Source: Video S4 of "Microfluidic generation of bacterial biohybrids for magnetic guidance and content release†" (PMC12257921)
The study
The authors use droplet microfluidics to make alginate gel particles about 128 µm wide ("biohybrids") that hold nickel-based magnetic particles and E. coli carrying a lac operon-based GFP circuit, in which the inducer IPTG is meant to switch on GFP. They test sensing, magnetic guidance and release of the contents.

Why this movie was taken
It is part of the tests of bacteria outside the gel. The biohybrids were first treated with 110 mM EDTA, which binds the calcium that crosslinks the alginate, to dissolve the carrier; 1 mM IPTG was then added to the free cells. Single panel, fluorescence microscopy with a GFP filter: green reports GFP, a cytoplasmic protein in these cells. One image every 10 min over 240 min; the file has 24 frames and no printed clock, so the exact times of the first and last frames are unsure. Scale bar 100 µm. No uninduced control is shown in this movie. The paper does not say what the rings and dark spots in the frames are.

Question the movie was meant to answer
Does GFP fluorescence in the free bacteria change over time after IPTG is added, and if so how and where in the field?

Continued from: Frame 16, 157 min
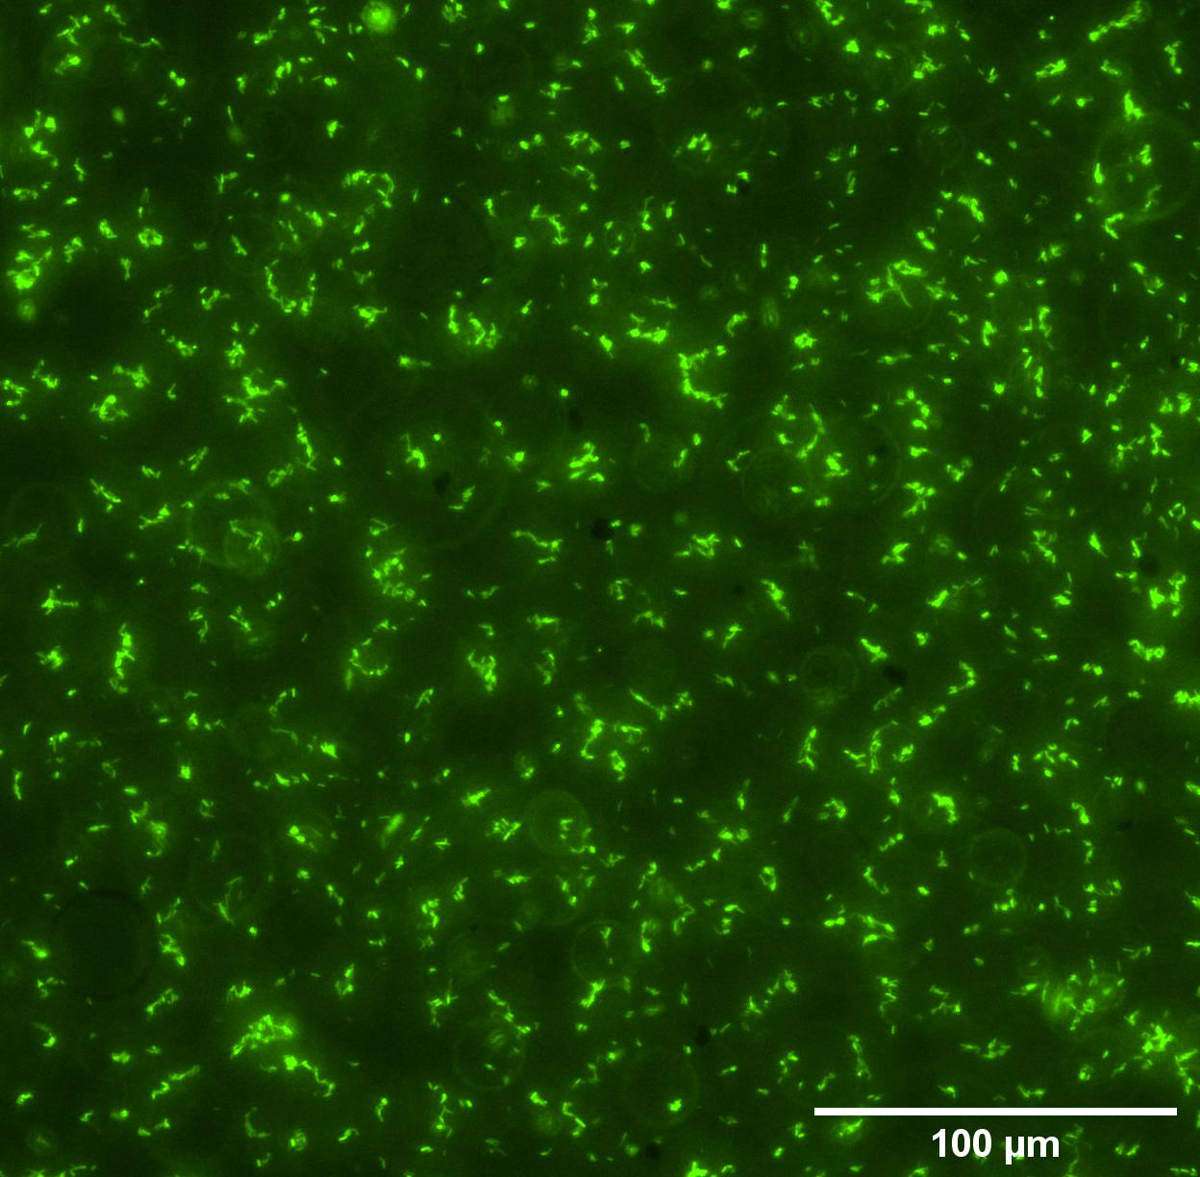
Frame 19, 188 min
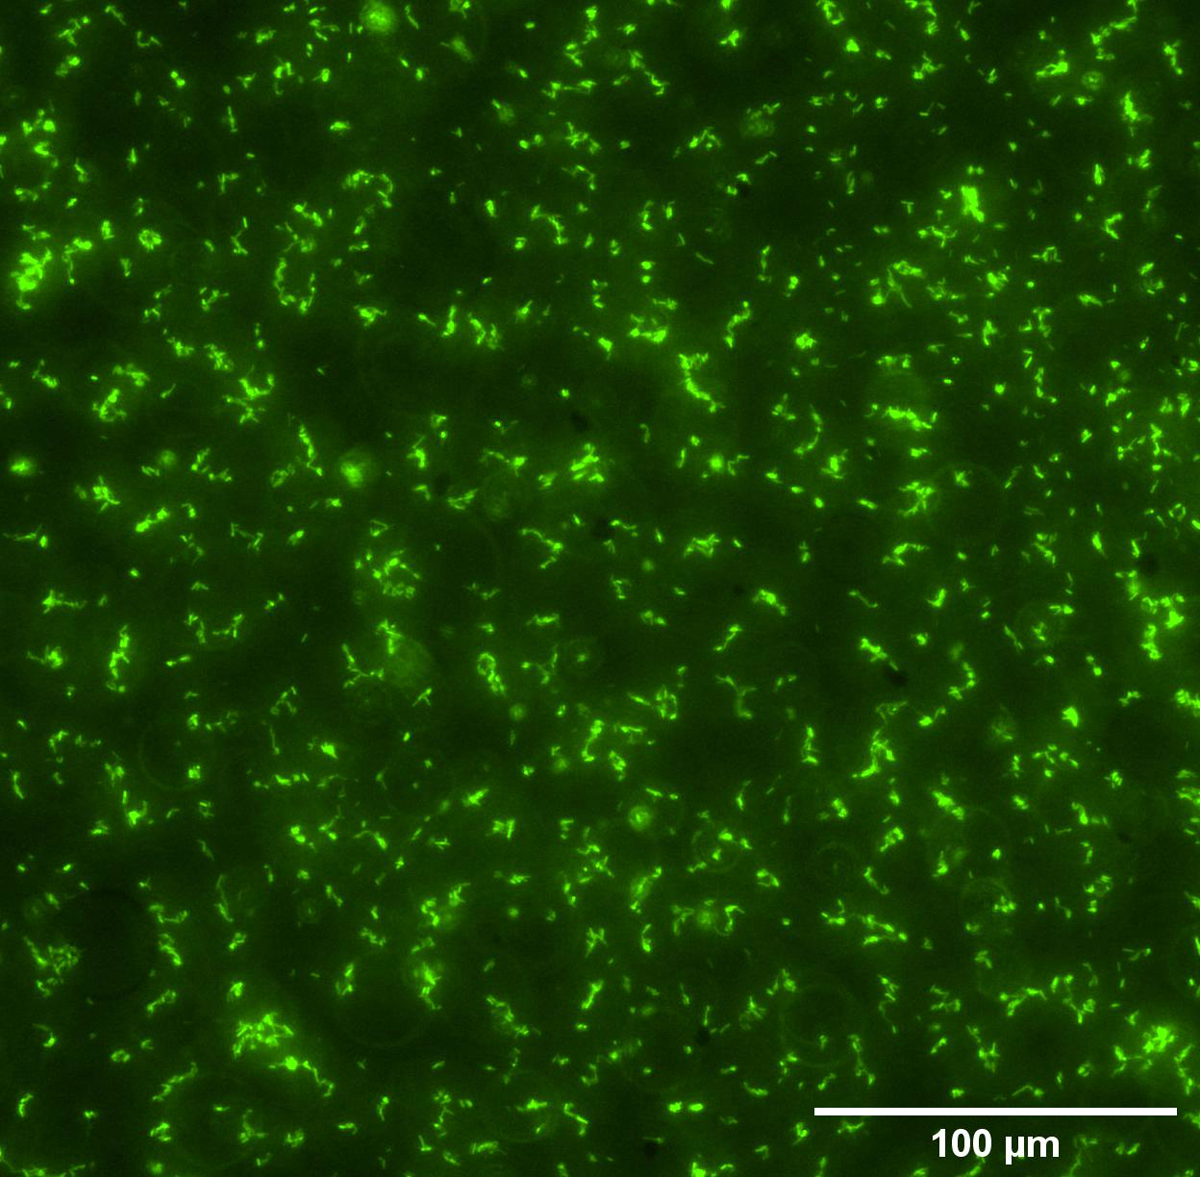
The freed bacteria are still adding to the surface mainly as aggregates, but attached clusters also rearrange. A branched clump closes into a loop about 6 µm wide with a short tail between 157 and 167 min, then keeps that form. Growth is unlikely to do this in 10 min; cells probably shifted position or a few arrivals joined. Nearby, a bright blurred clump at 177 min is replaced by a short sharp chain at 188 min, as another hazy aggregate appears beside it.

A beaded arc in the same area opens into a forked chain by 177 min. Cells there are probably held loosely, which weakens my suggestion at 157 min that a round, unlabelled object was shaping that arc.

Some small groups, including a V-shaped pair of rods, barely change over the whole interval, so fast division is not general. Isolated attached rods, steady until now, begin to dim, losing about 8% of their GFP signal by 188 min. Bleaching, dilution or loss of GFP could cause this, and so could weaker illumination or focus. In any case GFP made after induction is not outrunning the loss, and cell arrival still explains the added signal.

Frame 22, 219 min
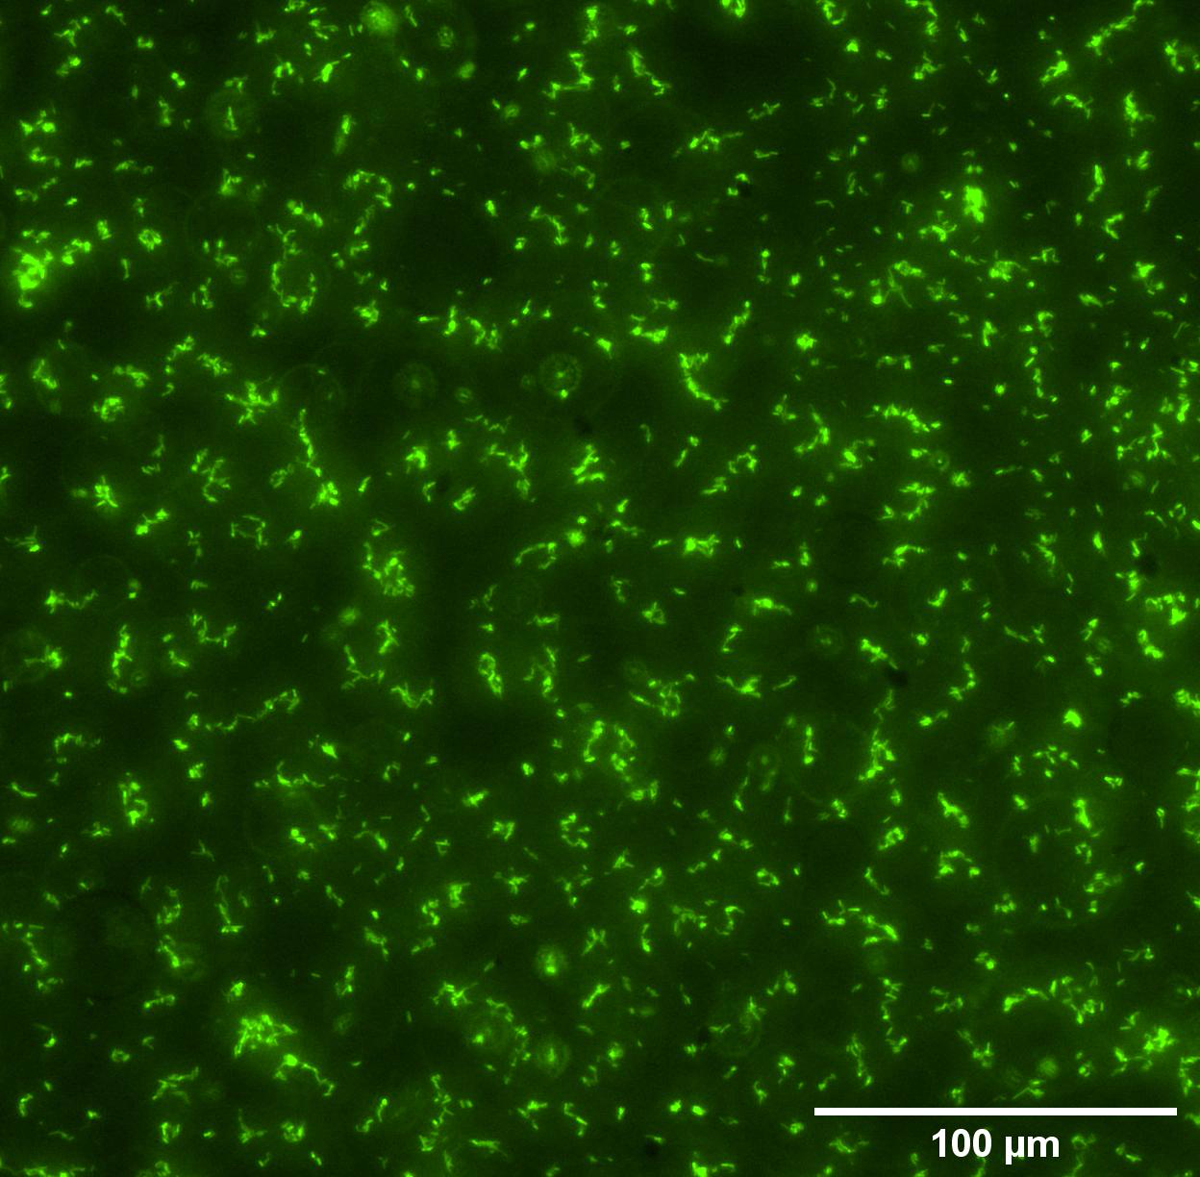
The freed bacteria are still landing as ready-made aggregates, which build larger networks on the surface. A hazy clump beside a branched group at 188 min is gone by 198 min, and a sharp, curved chain then fills in at its lower edge. Two blurred clumps above another group at 209 min are likewise gone by 219 min, leaving that group bulkier. Elsewhere, two separate short pieces become one wavy chain about 30 µm long.

Between 209 and 219 min a loose group becomes a broken ring about 14 µm wide. That is too many new rods for division alone in 10 min, so capture or regrouping is likelier.

Not every aggregate that reaches the surface stays: a ball of rods about 9 µm wide, resolved beside a large dark-rimmed circle at 188 min, is gone by 198 min. Attachment is otherwise firm, since only a couple of roughly 300 settled groups vanish during the interval. A small X-shaped group keeps its size and shape. Isolated attached rods dim further, to about 84% of their signal at 157 min, so there is still no IPTG-driven rise per cell, and total GFP signal has levelled off.

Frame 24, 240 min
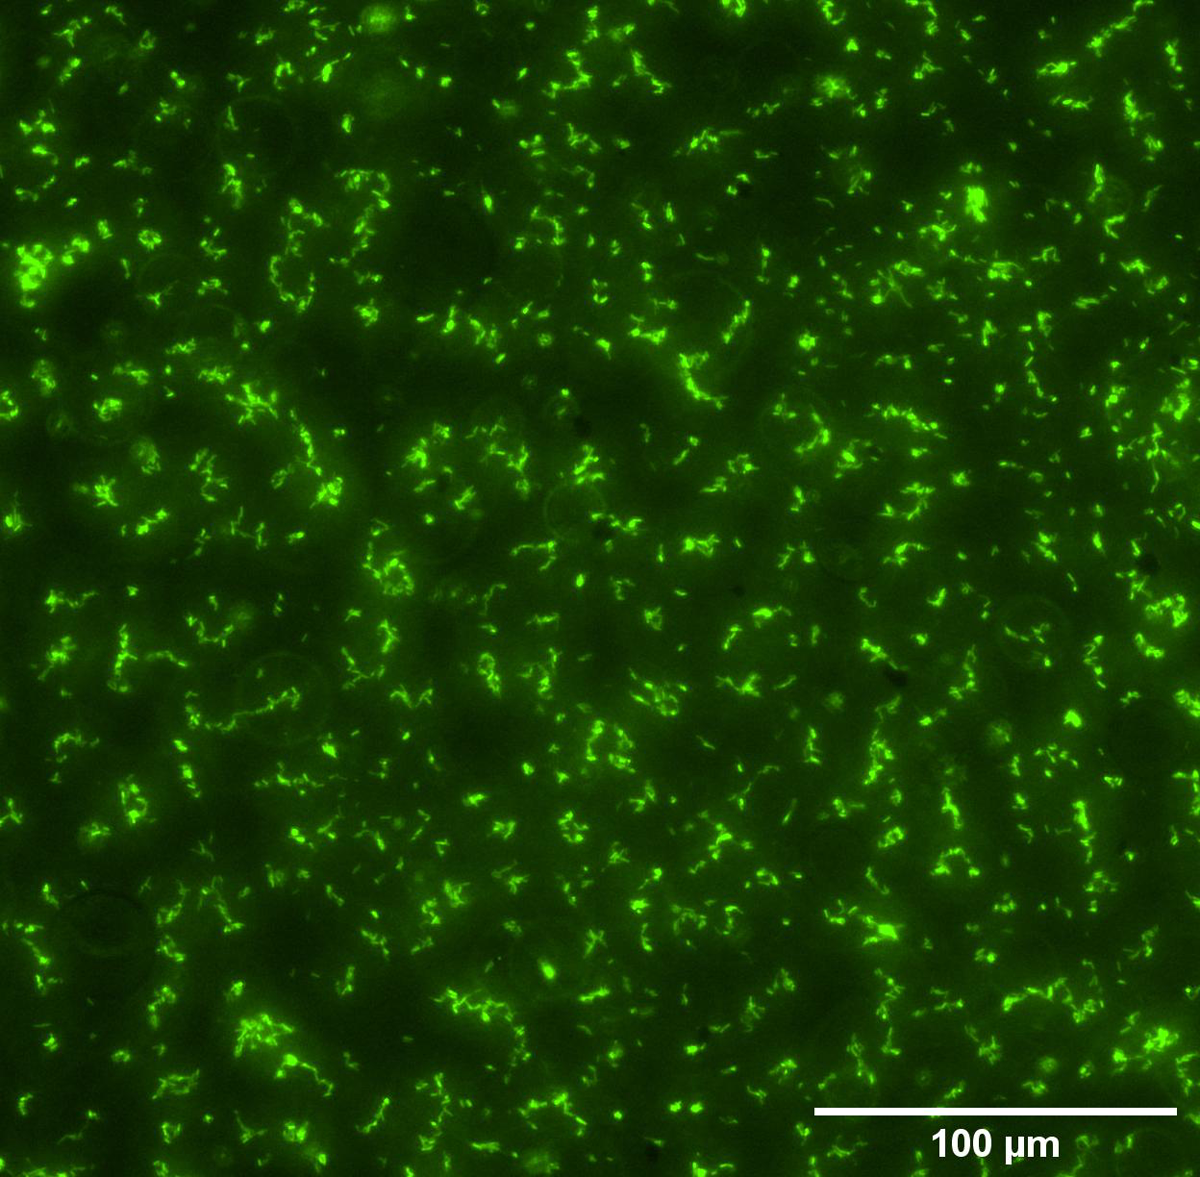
The freed bacteria are still landing as aggregates to the end. A bright, blurred clump at 230 min is replaced by a sharp, branched group at the same site by 240 min. Another blurred clump beside an attached chain disappears as a dense, bright knot forms at the chain's end. A ringed aggregate comes into focus as a small splayed group by 230 min, then becomes compact and much brighter by 240 min. Its cells probably bunched or tilted so that they overlap, a reminder that local brightening need not mean new GFP. One broken ring of rods largely keeps its form, so many attachments are stable.

Over the movie, GFP signal rises across the field because more GFP-containing cells reach the focal plane and cluster there, with some division possible, and then nearly levels off after about 190 min. Per cell there is no rise: isolated attached rods hold steady from 31 to about 157 min and end some 10-20% dimmer, and late arrivals are no brighter than early ones. Cells keep fluorescing for four hours after imaging began, which reports lasting GFP rather than new synthesis. Without an uninduced control, induction before the first frame, or synthesis just balancing losses, remains possible.

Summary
The engineered *E. coli* carry GFP under lac control: IPTG should release LacI from the operator, so GFP is made and then matures using oxygen (PMC3796512). EDTA dissolves the alginate by taking its calcium, and is known elsewhere to weaken the outer membrane as well (PMC4768232). At 0 min scattered freed cells already contain GFP, and one side of the field is nearly empty. By 31 min sharp rods lie across the whole field, too fast for division; flow and settling probably brought them. Separate rods and groups rise from about 50 at 0 min to 300 at 31 min, 500 at 63 min and 660 at 125 min, then hardly increase, as the out-of-focus drifting cells thin out. From about 73 min clusters grow as blurred aggregates give way to sharp chains at the same places, and between 125 and 240 min short chains and clumps join into branched networks, arcs and loops. Once settled, very few groups leave. Most isolated rods keep their length for hours, though a few lengthen, so rapid growth is not general.

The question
Largely answered for the field, not for IPTG. Total GFP signal rises steeply to about 125 min, spreads from one side to the whole field, becomes concentrated in clusters, and nearly levels off after about 190 min. The rise comes from GFP-containing cells reaching the focal plane: most newcomers appear at full brightness within one frame, and late ones are no brighter than early ones. Isolated attached rods keep their signal within about 5% from 31 to 157 min, then lose 10-20% by 240 min. In the same study's movie of cells still inside the gel, spots start almost invisible and brighten many-fold, clearly from about 70-90 min, partly through colony growth; no such rise occurs here. Imaging settings may differ, so brightness cannot be compared directly. Without an uninduced control, the movie does not show that IPTG caused any of the signal. Cells that were already induced before imaging, or that could not respond after EDTA, would both look like this.

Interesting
1. Many bacteria land as ready-made chains and clumps. They may be microcolonies grown inside the gel, or cells held by leftover alginate or by DNA from lysed cells. Landing is fairly certain, the cause is not. Labelled alginate, or alginate lyase and DNase treatments, would test this.

2. Some attached cells form arcs, loops and broken rings, several still present at 240 min. They may outline unlabelled round objects, or be buckled chains or chance contacts. My confidence is low. Brightfield or confocal imaging, and comparison with simulated random settling, would help.

3. Attached cells neither grow much nor brighten, then dim together after about 160 min whenever they landed. Cells may be arrested by EDTA or poor nutrients, and GFP is often long-lived, so fluorescence does not prove viability. The shared timing of the dimming suits a change in illumination or focus at least as well as bleaching or loss of GFP. A fluorescent bead standard would settle the dimming; viability staining, plating, and washing out EDTA with added calcium, magnesium and nutrients, with and without IPTG, would separate survival, growth and induction.

